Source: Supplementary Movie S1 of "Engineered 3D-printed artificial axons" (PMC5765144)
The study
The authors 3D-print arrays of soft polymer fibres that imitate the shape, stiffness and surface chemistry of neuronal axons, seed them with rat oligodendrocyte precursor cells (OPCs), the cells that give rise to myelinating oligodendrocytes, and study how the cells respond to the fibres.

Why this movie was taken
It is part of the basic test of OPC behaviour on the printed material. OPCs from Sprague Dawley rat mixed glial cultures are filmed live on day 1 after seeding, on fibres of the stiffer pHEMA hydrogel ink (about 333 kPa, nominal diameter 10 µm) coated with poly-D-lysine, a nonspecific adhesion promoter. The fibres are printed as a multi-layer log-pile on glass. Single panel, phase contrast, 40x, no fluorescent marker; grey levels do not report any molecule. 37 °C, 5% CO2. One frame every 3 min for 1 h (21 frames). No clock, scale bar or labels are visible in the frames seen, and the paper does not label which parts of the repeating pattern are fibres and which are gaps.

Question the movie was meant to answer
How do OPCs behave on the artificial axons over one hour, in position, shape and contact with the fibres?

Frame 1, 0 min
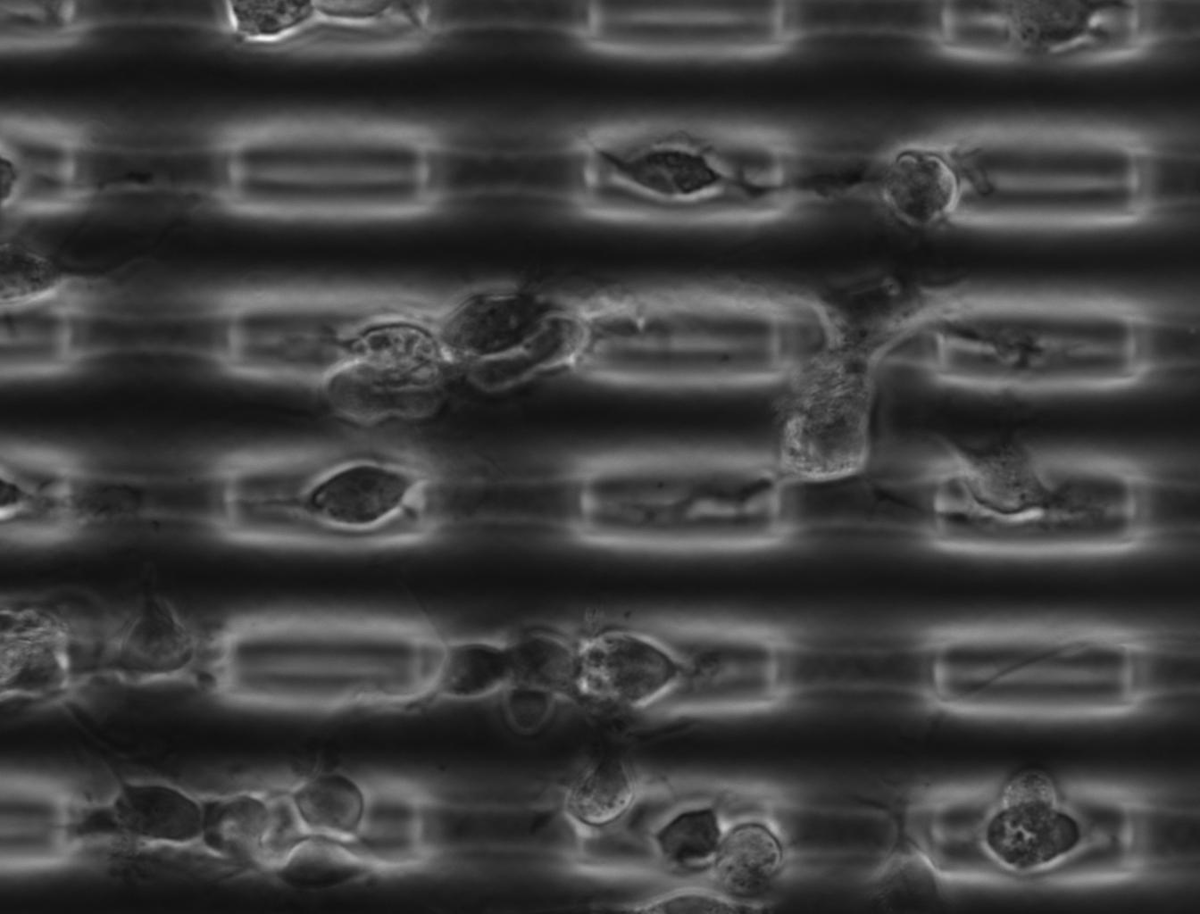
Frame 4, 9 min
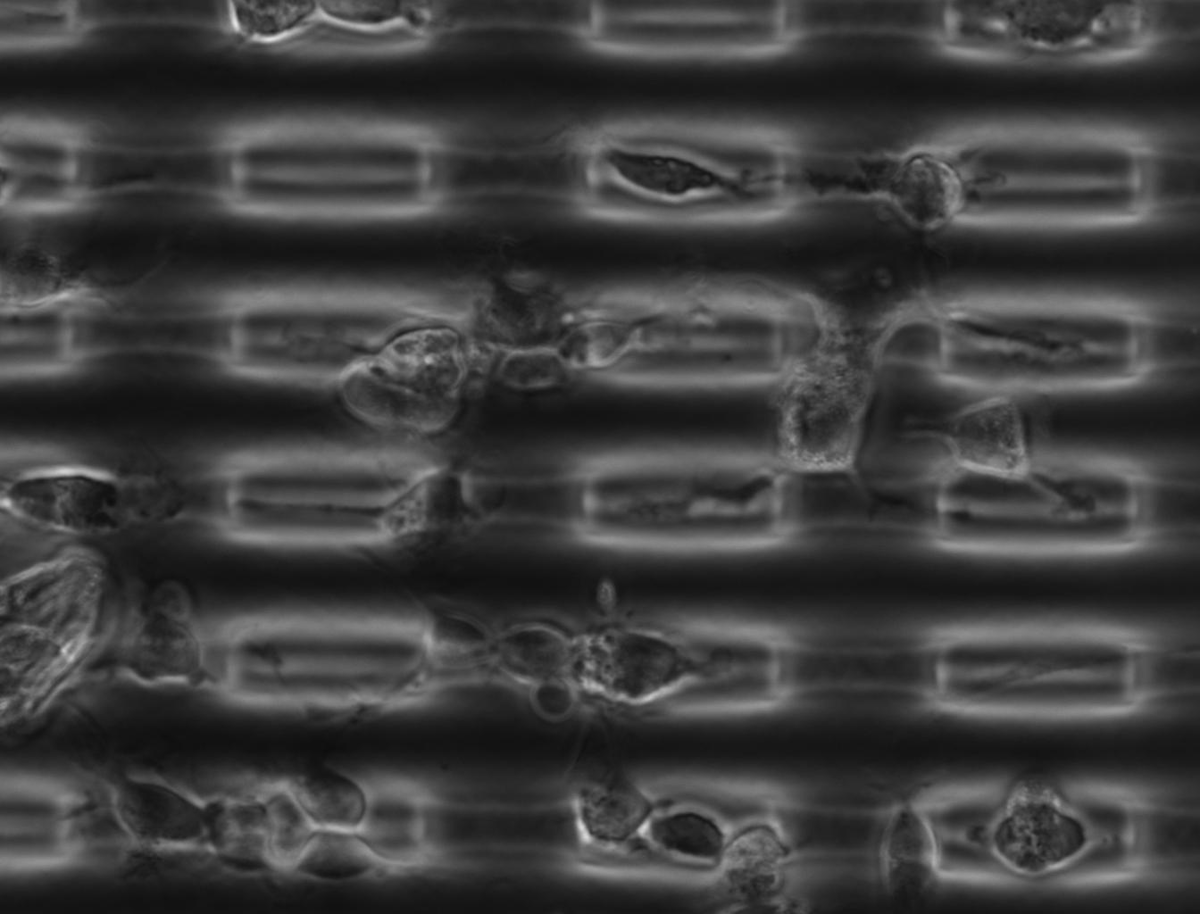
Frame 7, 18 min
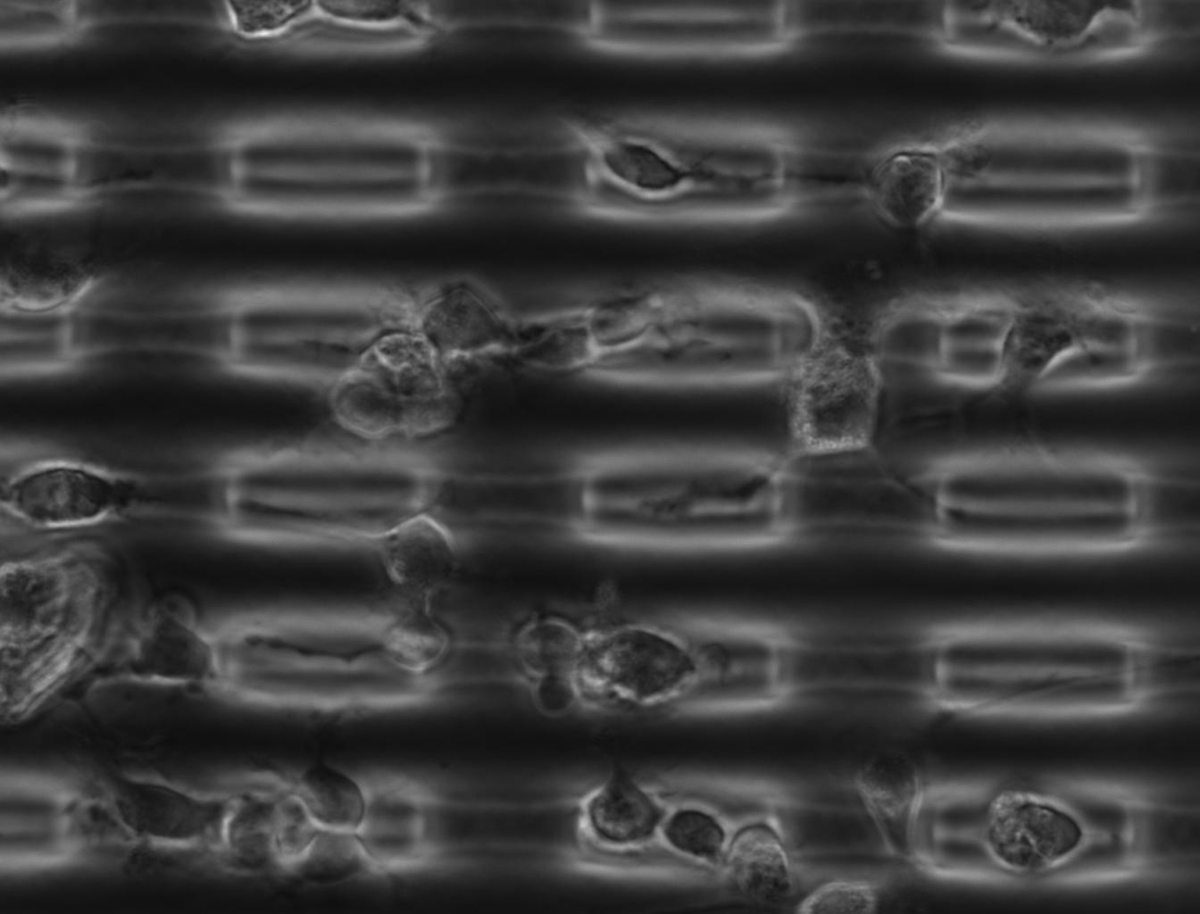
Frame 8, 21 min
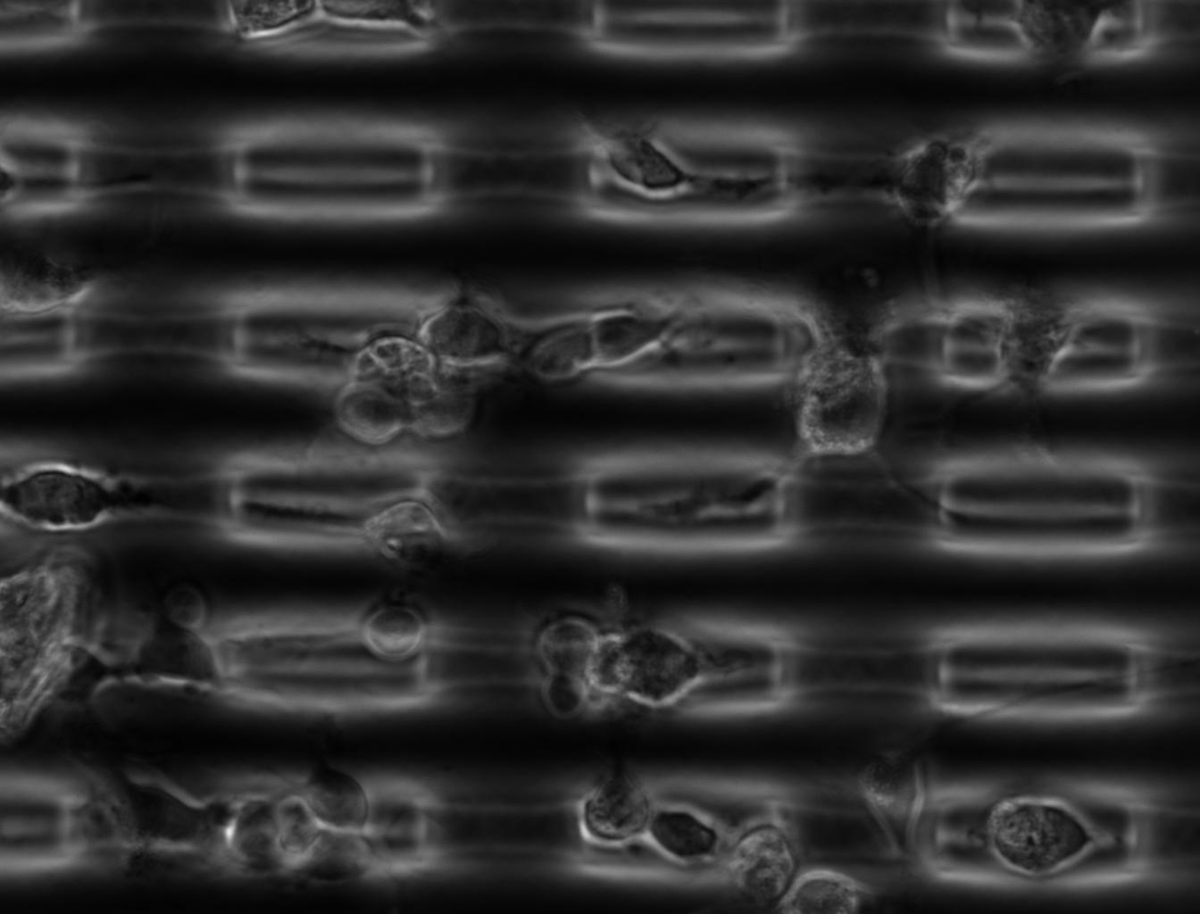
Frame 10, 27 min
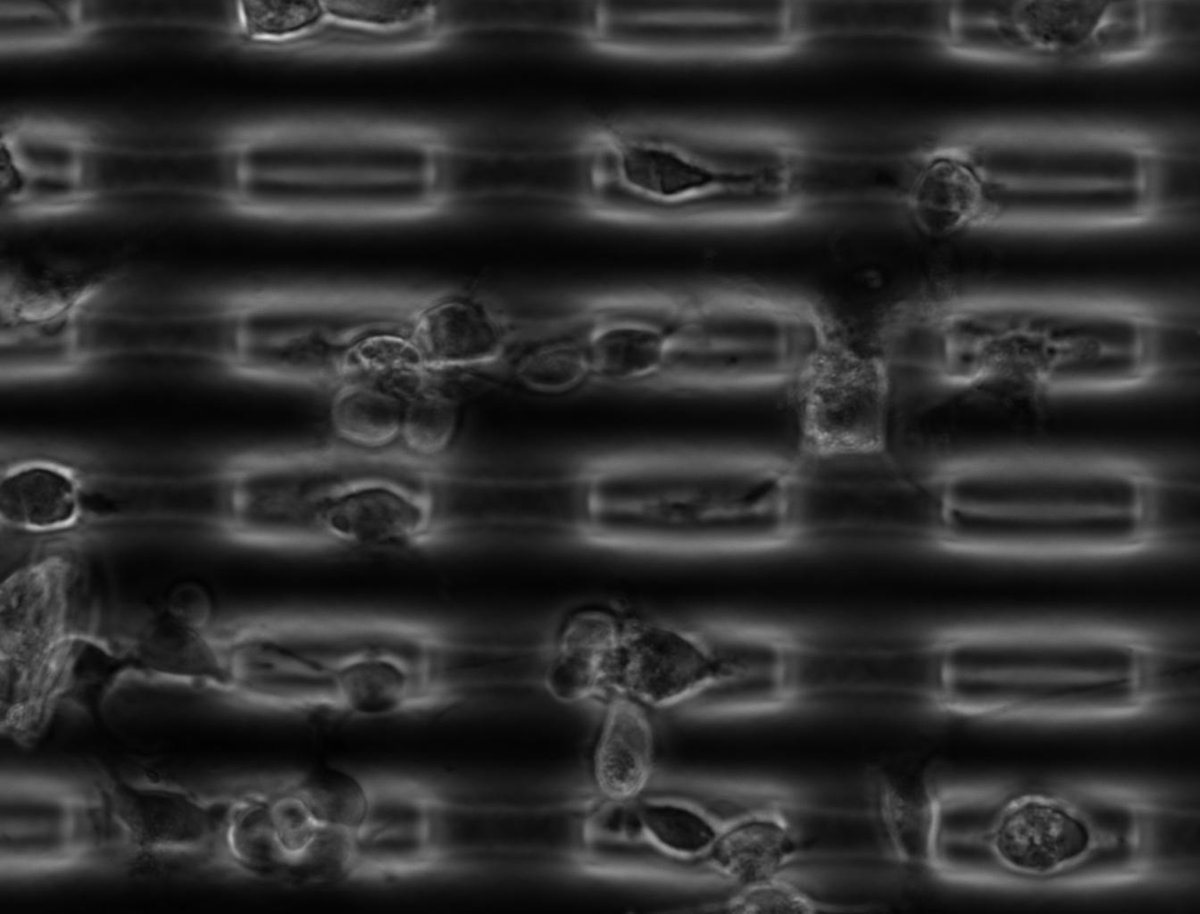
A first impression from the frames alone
A migrating soma leaves its row on a tether and returns almost to its starting place. Seen: the soma reaches the compartment end by 9 min, turns out of the row by 12 min, and is back as a spindle in the same compartment by 27-30 min. A thin process stays in the original row while it is away and is no longer a separate long line once the soma is back. Inference: the process works as an elastic or contractile tether and a kind of positional memory, so an OPC can sample a neighbouring fibre without losing its place. A persistent front-rear reversal in which the old tail becomes the new front would look similar.

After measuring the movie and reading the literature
Cell leaves, meets neighbour, returns along its tail
One cell on a printed fibre lattice moved about 14 µm towards a neighbour while keeping a thin process anchored where it had been, and was back within half an hour; two other cells that moved off with a process left behind did not come back, so the process is not shown to pull cells home.

No test of cause can be run on this movie: nobody cut the process, measured force or marked cell contact. What follows rests on one returning cell.

The excursion is real. The lens-shaped cell moves right, turns into the dark band by 12 min, is furthest away at 15-18 min and is back at 27-30 min. Its greatest displacement is about 80 px, roughly 14 µm; it ends about 3 µm from its start and stays to 60 min. Drift of up to 8 px cannot produce this. One correction: the soma crosses only about a third of a row pitch and never reaches the next row, and the rectangles are probably openings between fibres. 'Samples a neighbouring fibre' therefore goes too far.

The process is real too. Its far end stays at the compartment wall, its length roughly doubles while the soma is away, and it is straight within a pixel at frames 6-9. It then shortens to a broad stub. Anchorage is well supported; tension is untested. The return, about 1.2 µm/min, is no faster than the outward trip and does not look like recoil.

Counts speak against a tether that brings cells home. Of three cells followed leaving a place with a process attached, one returned. The right-hand cell moved to the row above and stayed; the lower-row cell moved up and stayed.

A neighbour is involved in the returning case. Bright-line signal in the gap rises from 0.05-0.08 to 0.34 at frame 7, then falls to 0.03 by frame 10; cell-free strips give 0.01-0.05. Net retreat starts as the signal falls. But contact repulsion is not established: about four other contact sites persist, including the same cell resting against the clump above at the end, cell edges may add to the signal, and one normalised thread test failed to separate early from late frames. I therefore favour a reversal whose trigger is open, with spontaneous reversal somewhat likelier than contact.

The paper uses the movie to show migration and reports no such track in what I read; stills of day-1 cells in Figs 4 and S7 do not bear on it. The nearest paper opened describes the same logic in bipolar Schwann cells, whose tail can become the front. What is left is one OPC example on a printed lattice. Movies S4 and S5 do not test it. A longer, faster movie with counted returns would.

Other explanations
1. Elastic or contractile tether pulls the soma home (about 12%). FOR: fixed end, straight line f6-f9, shortening on return. AGAINST: only 1 of 3 cells with an attached process returned. The return is not a recoil: about 14 µm in 12 min (1.2 µm/min; fastest 3 min step about 2 µm/min) against about 1.9 µm/min outward. Straightness does not measure force.
2. Positional memory (about 3%). AGAINST: 1 return; the right-hand cell moves up from its row with a process still there at f3-f5, loses it and is still in the row above at f21; the lower-row cell moves up at f9-f10 and remains there to f21, a process still linking it below.
3. Contact repulsion by the neighbour (about 30%): evidence for and against above.
4. Spontaneous reversal (about 50%). FOR: known in bipolar Schwann cells filmed without contacts; persistent contacts elsewhere here. AGAINST: the coincidence with parting.
5. Identity swap of the two round bodies (about 3%). AGAINST: both separately visible f5-f12, process joined to the upper one.
6. Drift, focus or light (about 1%): excluded for the movement.

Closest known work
Nearest: PMC3522601 (opened, passages). Isolated bipolar Schwann cells move the soma along their processes; under a DMSO control gradient 12.5% of 16 reverse, and frontal myosin II inhibitors make most reverse, the old tail becoming the new front. Same: out-and-back logic. Differs: Schwann cells on coverslips. Left as new: only one rat OPC example on a printed lattice, with the far end of the process held during a sideways excursion.
PMC8766310 (opened, passages): review; migratory OPCs retract processes and redirect after touching another OPC. Differs: in vivo.
PMC4181976 (opened, passages): zebrafish OPC processes retract on contact with MEP glia.
PMC3648797 (opened, passages): OPC soma swelling before movement; nothing on tethered return in the passages.
PMC11790904 (opened, passages): leading-process extension raises membrane tension and triggers soma movement in neurons; front process, other cell type.
PMC13542502 (opened, passages): OPC-neuroblast contacts aid migration.
PMC5161303, PMC3773336 (not opened): collisions on narrow tracks.

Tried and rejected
- My first version gave contact about 50% as the trigger. A survey of contacts found 1 parting in about 5 sites, so it was lowered to about 30%. The survey is by eye and not exhaustive.
- Normalised full-length thread test: does not separate f1-f3 from f10-f12. Fixed-line thread test: inconclusive, maxima at profile edges. In the raw search, windows crossed by cells or debris gave high values (up to 16.6), and one mostly clear window reached 2.89 at f5.
- Process thickening before return: width is flat from f5 to f9 (11.7-13.3 px), and the contrast jump at f8 is shared by an empty compartment (0.86 to 1.38). This gives no support for a front-rear switch before the return.
- Ridge tracing at f1-f4 locks onto a static lattice line and is not used.
- Texture centroid for amplitude: diluted by lattice edges.
- Fibre identity: bright-edged rectangles are probably openings and dark bands fibres (inference), so 'sampling a neighbouring fibre' is not established.

